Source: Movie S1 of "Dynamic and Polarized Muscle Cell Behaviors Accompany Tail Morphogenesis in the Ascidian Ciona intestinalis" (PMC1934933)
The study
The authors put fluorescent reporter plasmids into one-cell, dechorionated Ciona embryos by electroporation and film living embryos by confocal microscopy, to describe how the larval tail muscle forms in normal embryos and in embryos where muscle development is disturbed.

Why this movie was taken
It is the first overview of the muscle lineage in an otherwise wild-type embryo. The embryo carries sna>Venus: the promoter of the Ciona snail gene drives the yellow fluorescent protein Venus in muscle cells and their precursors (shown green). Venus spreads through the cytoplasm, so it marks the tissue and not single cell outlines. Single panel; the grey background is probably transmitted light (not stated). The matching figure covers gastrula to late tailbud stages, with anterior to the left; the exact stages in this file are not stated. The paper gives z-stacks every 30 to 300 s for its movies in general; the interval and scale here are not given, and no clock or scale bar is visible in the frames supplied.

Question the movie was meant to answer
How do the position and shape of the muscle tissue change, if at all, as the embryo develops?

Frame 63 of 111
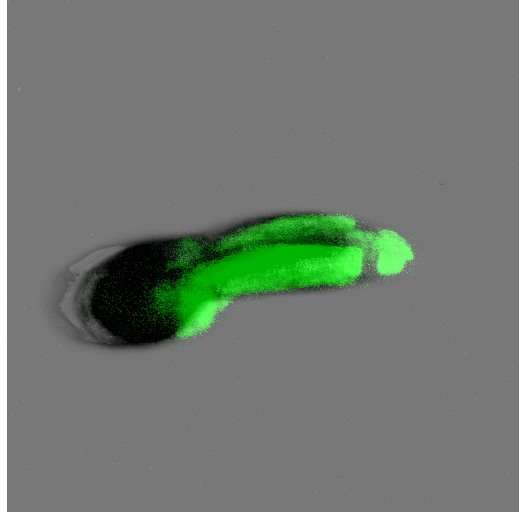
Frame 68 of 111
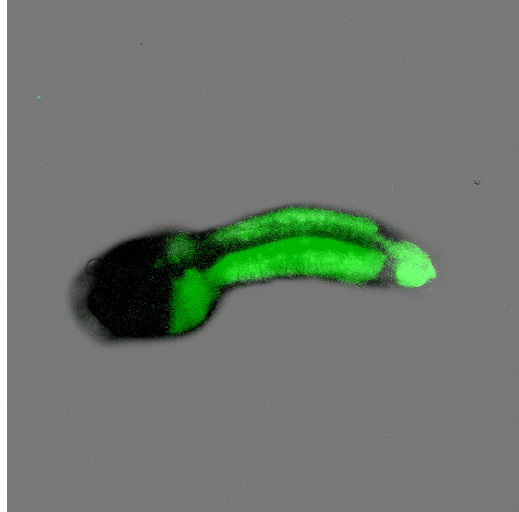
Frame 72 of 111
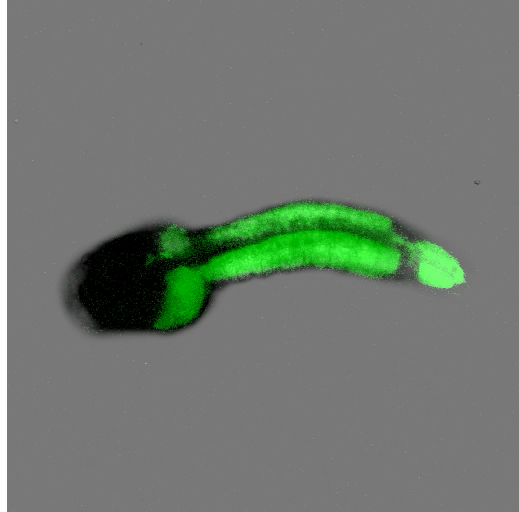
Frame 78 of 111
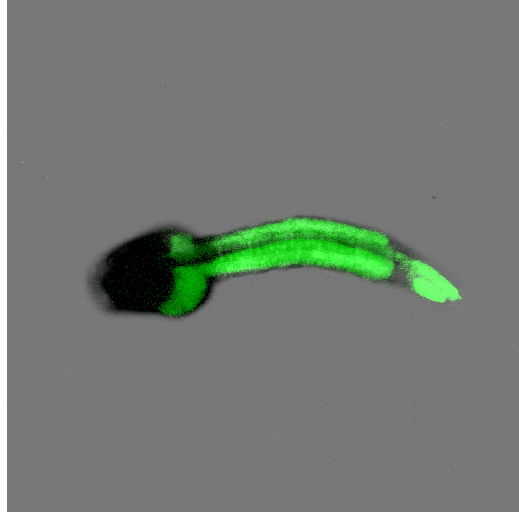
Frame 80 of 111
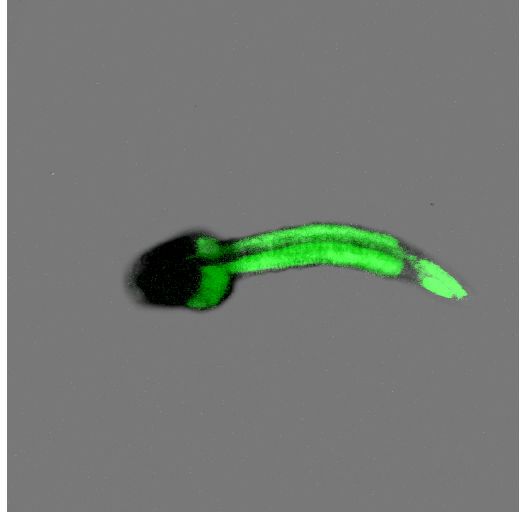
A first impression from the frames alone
A nearly Venus-free gap opens within the muscle line and persists on both sides. Frames: cap and bands nearly touch at first, a narrow gap widens clearly by frame 89, and later frames show continuous body with only sparse Venus specks. The specks suggest low rather than absent label. Inference: the gap may hold A-line muscle in which this snail promoter is weak, which would make the reporter lineage-selective within one tissue. Mosaic plasmid loss is possible, but a similar gap in a companion embryo makes chance less likely. Another possibility is that thin stretched cells dilute the label.

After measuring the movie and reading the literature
Muscle reporter skips a stretch near tail tip
In all three sea squirt embryos where the region could be seen, a glowing muscle marker skipped a short stretch just before the tail tip; the stretch may hold muscle cells of a different embryonic origin, but this was not tested.

The decisive tests, a lineage trace of A8.16 and a muscle stain in a reporter embryo, are absent from these files. What follows establishes a gap; which cells fill it remains inference.

Ciona tail muscle comes from a large primary B-line set and small A-line and b-line secondary sets at the rear. The first reader saw that Venus under the snail promoter leaves an empty stretch before a bright tail-tip cap, and guessed it holds A-line muscle.

The stretch is real. It appears in 3 of 3 embryos in which the region is visible: S1, one embryo shared by S2, S3 and S6, and one in Fig. S7A with the Tbx6b promoter. Only S1 shows both sides. There it begins by about frames 55-56. In the last frame, with ordinary contrast, green excess is 180 in the band, 136 in the cap, 1.2 in the gap and zero in background, while the tail shadow runs through. Two findings went against the original wording. A speckled midline strand links the upper band to the cap in about frames 58-88, so the projection is not empty throughout. And widening in S1 is not measurable, because magnification changes and the field jumps at 90.

In S3 no nucleus above threshold lies between the last band nucleus and the tip cluster from the first frame, and the interval grows about 2.2-fold. A nuclear label makes dilution unlikely, and recurrence in the same place argues against mosaic loss, though three embryos are few.

Is muscle present in the gap? Muscle actin, myosin light chain and troponin transcripts fill the wild-type tail nearly to the tip, in younger embryos. In Fig. S7A a membrane dye outlines one large unlabelled profile there. The schematic places A8.16 and b8.17 at the rear, and a review assigns b8.17 to tail-tip muscle. Against this, the schematic shows no interval between them, S6 slices show notochord-like discs in the gap, the tip nuclei are small and were not reliably countable (5-7 by eye, 2-5 segmented), and the sna reporters also mark non-muscle trunk cells. I hold unlabelled A-line muscle at about 0.6. Because Tbx6b shares the gap, a focus on snail alone is too narrow.

The paper pictures the gap, and I found no comment on it. Figures 5-8 and S1, S2, S4 and S6 were not opened. Lineage-specific control of snail is, from memory, an old result, so this is a modest new instance with a practical caution for users of these reporters.

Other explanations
1. Gap contains no muscle, or only very thin muscle, and the tip cells are a separate group such as endodermal strand or nerve cord: about 0.2. For: small crowded tip nuclei, notochord-like discs in the gap in S6, non-muscle labelling elsewhere. Against: apparently continuous muscle-gene in situ, the unlabelled profile in Fig. S7A.
2. Mosaic plasmid loss: about 0.12. For: electroporation is mosaic (established) and the S2/S6 embryo is visibly patchy; only 3 embryos. Against: same position in 3 of 3 embryos and on both sides in S1.
3. Dilution in stretched cells: about 0.05. Against: the nuclear reporter shows no nuclei above threshold in the gap from its first frame, and neighbouring stretching muscle stays bright. Nuclei below threshold are not excluded.
4. Focus, clipping or display artefact: about 0.03. Against: frame 111 with ordinary contrast keeps the gap; Fig. 1 projection shows it.

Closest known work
Nearest opened: PMC8073528 (passages), a review giving Ciona b8.17 as two tail-tip muscle cells per side plus neural/endodermal-strand cells and A8.16 as neural-muscle. Same: the lineage map that could explain cap and gap. Left as new: only that sna and Tbx6b reporters skip a stretch there.
PMC1934933 (source, opened): same images, no comment found on the gap.
PMC3458022 (passages): fgf9/16/20 is expressed in a few posterior muscle cells near the tail tip. Same: rear muscle is molecularly distinct. Differs: no snail reporter in the passages read.
From memory, leads not opened: Erives, Corbo and Levine 1998 on lineage-specific regulation of Ciona snail; Hudson, Sirour and Yasuo 2015 (cited) on Snail in the neural plate, which I recall as showing endogenous Snail in lateral A-line cells; if so the gap reflects the plasmid fragment or brief expression rather than absent snail. Searches returned no title or opening describing the gap.

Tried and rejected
Automated band-to-cap distance through all frames: usable only near 56-65, because the midline strand bridges the components later. Absolute gap growth in S1: rejected because of zoom changes and no scale. S8/S9 as a test for muscle in the gap: tail tip not shown usably. Phalloidin Fig. S5: mid-tail only. Counting tip nuclei by segmentation: merged and out-of-threshold objects, 2-5 found against 5-7 by eye. Counting S2, S3 and S6 as three embryos: rejected, apparently one.

